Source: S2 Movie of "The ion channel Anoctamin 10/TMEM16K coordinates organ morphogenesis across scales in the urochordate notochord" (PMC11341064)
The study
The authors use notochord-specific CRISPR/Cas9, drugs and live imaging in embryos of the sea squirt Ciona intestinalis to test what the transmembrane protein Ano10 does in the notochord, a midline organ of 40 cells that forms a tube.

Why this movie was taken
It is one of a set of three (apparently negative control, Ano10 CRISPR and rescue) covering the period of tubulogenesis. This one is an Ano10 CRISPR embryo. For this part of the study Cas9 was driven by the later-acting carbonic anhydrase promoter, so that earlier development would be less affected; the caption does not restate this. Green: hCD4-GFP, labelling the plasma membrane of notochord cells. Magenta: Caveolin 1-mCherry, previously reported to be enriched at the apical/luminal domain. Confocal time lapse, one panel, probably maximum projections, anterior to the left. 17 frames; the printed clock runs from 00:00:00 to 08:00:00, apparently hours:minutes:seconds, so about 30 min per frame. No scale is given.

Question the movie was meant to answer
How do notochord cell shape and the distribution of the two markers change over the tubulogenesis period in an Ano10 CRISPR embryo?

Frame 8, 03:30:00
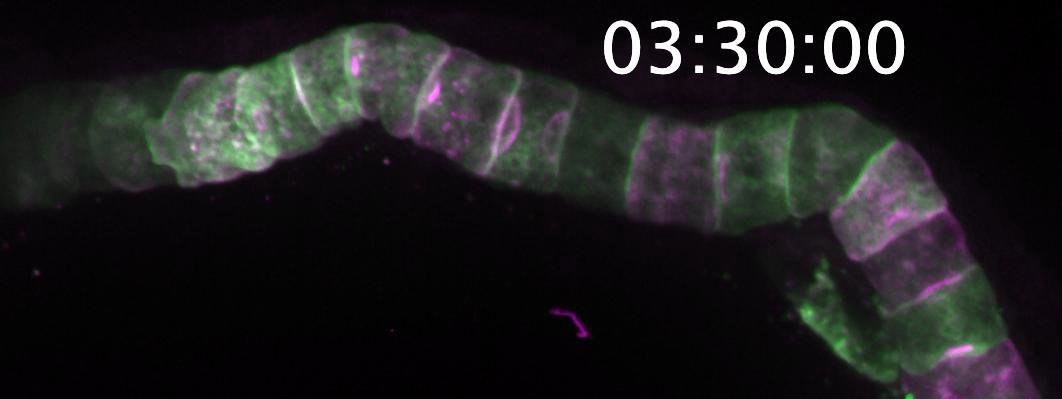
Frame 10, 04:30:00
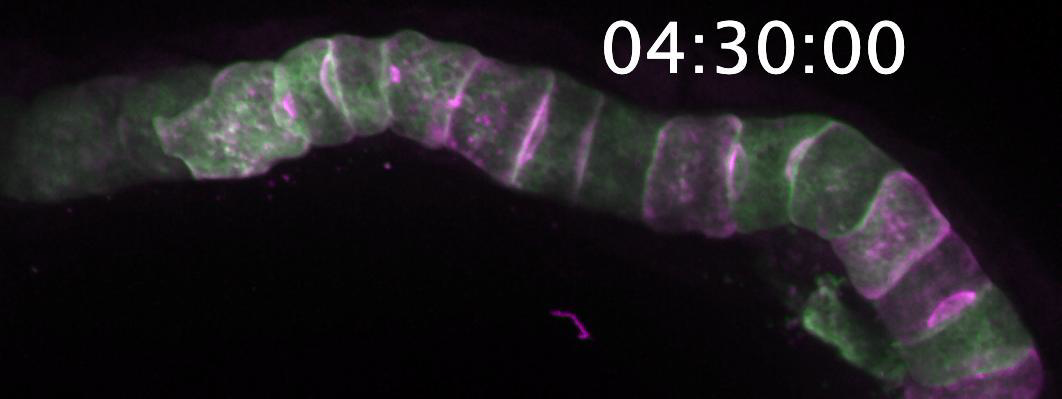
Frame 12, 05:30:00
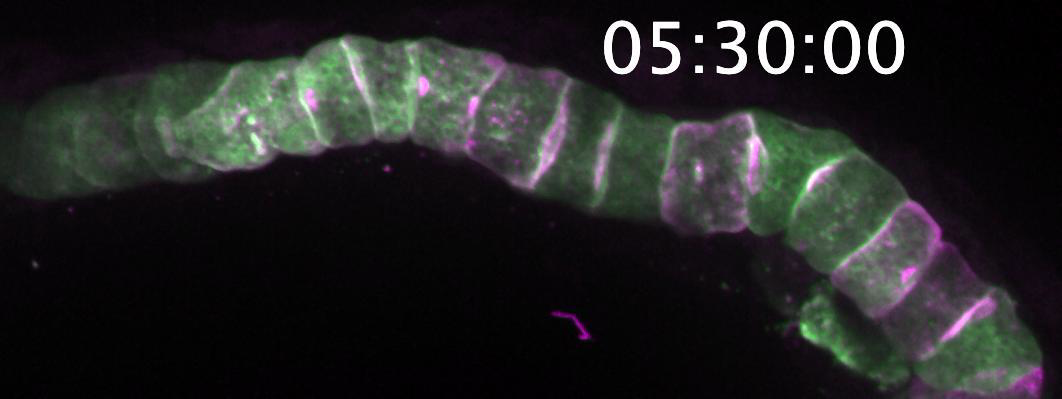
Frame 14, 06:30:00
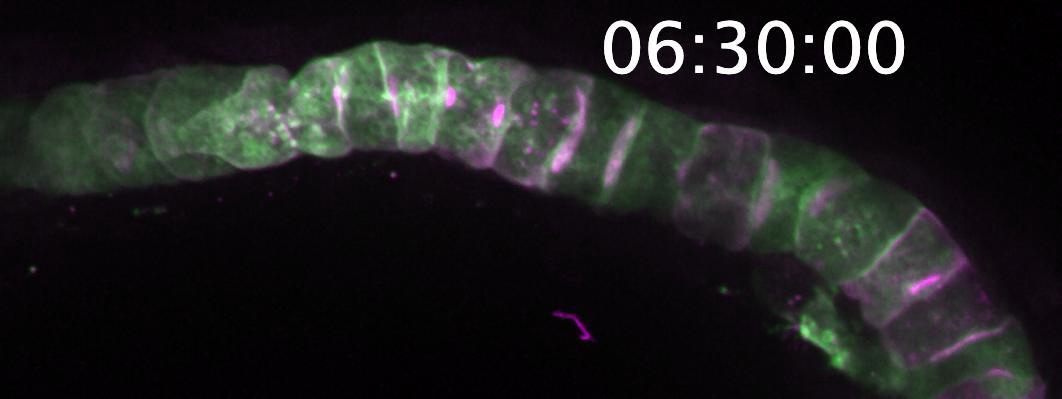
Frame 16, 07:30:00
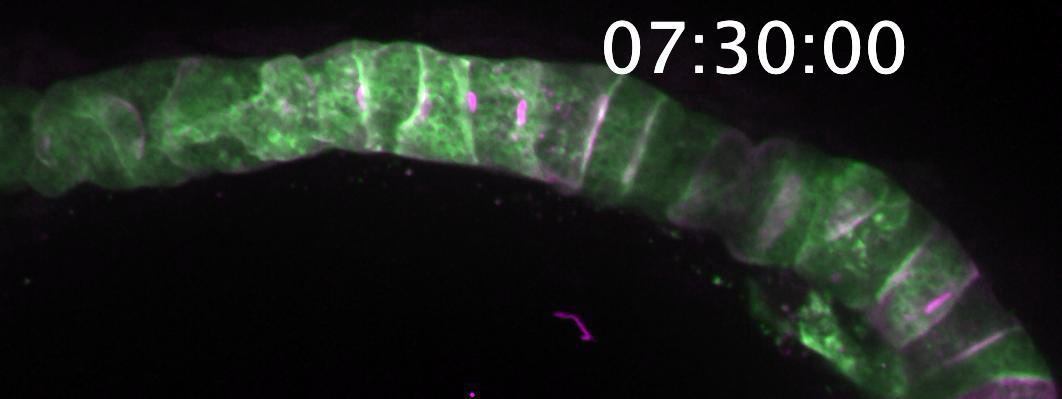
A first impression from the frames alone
Apical pockets inflate and collapse repeatedly while their Caveolin 1 domain stays in place. The frames show Caveolin 1-lined domes flattening to bars or lines and later reopening at the same cross-walls. The tail pocket is domed at 03:00, a bar at 03:30, domed again from 04:00 to 05:00 and slim at 05:30. The mid-row lenses thin by 07:00-07:30 and swell at 08:00. Normal Ciona lumens are known to enlarge and then join. Inference: apical identity is uncoupled from volume retention, as if a seal leaks, fluid is reabsorbed or cortical tension expels it. Ano10 may then be needed to hold or pressurise the lumen more than to specify it. One pocket appears to switch sides of its wall, so tilt explains part of the change.

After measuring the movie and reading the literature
Stalled notochord pockets flatten; one clearly reopens
In one sea-squirt embryo edited at Ano10, three measured pockets between notochord cells flattened from domes to bars and one clearly bulged again without sign of wall tilt, but flat projections cannot tell whether fluid was lost.

What the claim needs most could not be tested: no 3D volumes, no fluid marker and no matched control pockets exist in the supplied movies.

The notochord tube of Ciona forms when pockets open between neighbouring cells, swell, tilt and fuse. In this Ano10-edited embryo the pockets I followed open but do not fuse. The first reader saw them flatten and reopen while Caveolin 1 stayed at the wall.

I followed three pockets. All three flattened from domes of 26-31 px (24 px for the second mid-row pocket) to bars of 9-14 px; a wall without a pocket is 8-9 px. One of three shows a full close-and-reopen without sign of tilt: the tail pocket, 26, 11, 24 px in consecutive frames. Even this depends on threshold (19, 11 or 9 px at the dip). The second mid-row pocket reopened from 13 to 21 px, but its wall was then broad (14 px). The first mid-row pocket fluctuated, and its claimed swelling at 08:00 is only 12 to 14 px. 'Repeatedly' is therefore too strong.

Flattening need not mean emptying. The first mid-row pocket widened from 46 to 78 px as it thinned, so its early flattening is largely spreading. The tail pocket lies between a Caveolin-rich and a Caveolin-poor cell, and at its dip there is a weak bump on the poor side; it may have bulged into the dim cell. That is inference. Against this, the rough volume index is not constant: it fell from 18 to 3 and returned to 17 in the tail pocket, and from 33 to 7 in the first mid-row pocket with thin flanks and constant height. Real fluid loss remains possible.

No other movie showed close-and-reopen (0 of 5). One pocket with the inhibitor NS3728 flattened late by eye, but automatic measurement there was unstable. In control, rescue and DMSO embryos domes grow until cells tilt, yet one control cell also changed from line to ring to line, so changes of projected shape are not proved specific to Ano10 loss.

The paper already reports normal apical domains and initiation with failed expansion, tilting and joining, and a steadily rising mean area. It does not mention collapse or leak. Papers opened cover ion transport, junctions and actomyosin, not reversal of single pockets.

Best account: stalled, soft pockets reshaped by neighbouring cells and tail movement, perhaps with some fluid loss. Full z-stacks every few minutes, with a fluid marker and both cells labelled, would decide.

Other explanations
(1) Real fluid loss and refill with the apical domain retained, about 20%. For: the index falls above, especially tail f7-9 and J1 f12-13. Against: maximum projection, unequal labelling of the two cells, 30 min sampling, no fluid marker; only 1 clean full reversal. Leak, reabsorption and squeezing cannot be separated.
(2) Wall tilt or tail motion as the whole account, about 20%. For: broad flanks at J2 f13-14 and J1 f14; by calculation a flat 60 px disc tilted about 17 degrees looks about 18 px thick; a control pocket also changes look. Against: sharp flanks and D-shaped domes at tail f7 and J2 f7-8.
(3) Segmentation, contrast or bleaching, about 5%. Against: changes are plain by eye and up to 2-3 times baseline wall width.
The remaining 5% is left for causes not considered. Separately, any of these could be normal pocket behaviour not caused by losing Ano10; the controls cannot exclude that.

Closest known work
Nearest: PMC11341064 (opened), the source paper: apical domains present, lumens under-expand. Left as new: single pockets change thickness non-monotonically, with one clean close-and-reopen.
PMC10047359 (opened, passages): Ciona lumen inflation needs transporters and tight-junction proteins and cites junction remodelling at the lumen ring; no pocket cycling in the passages read.
PMC13042197 (opened, abstract and start of introduction): cyclic inward contraction of basal actomyosin bundles drives lumen growth in ascidian notochord; cyclic force, but no lumen cycling in what I read.
PMC7661463 (opened, passages): review of polarity and lumen growth; no cycling in the passages read.
PMC10007804, PMC9698811, PMC10014252, PMC8001136, PMC11978462: search openings only, other causes of failed lumen growth.
Inflate-and-collapse cycles in other cavities are recalled, not checked; if counted, this would be a new case of a known kind.

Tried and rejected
Tests the claim needs and which could not be run: 3D volume (only projections supplied), fluid or leak marker, equal labelling of both cells, and stage-matched control pockets over the same hours. Control thickness was not quantified.
Segmentation without a hull lost open rings and was rejected. The ellipsoid index assumes symmetry about the tube axis and equal labelling; it is a rough guide only. S10 automatic depth was unstable (for example 20/14/13 px at f5, 26/11/10 at f9, 23/23/5 at f10), so it does not support the S10 flattening, which rests on sight. Flank widths at tail f17 (31.5 px) and J1 f4 (15 px) look like edge errors; J1 f16 (12), tail f11 (12), f12 (14.5) and f15 (13) were also broad. Side-switching into the dim neighbour at tail f8 was not proved.

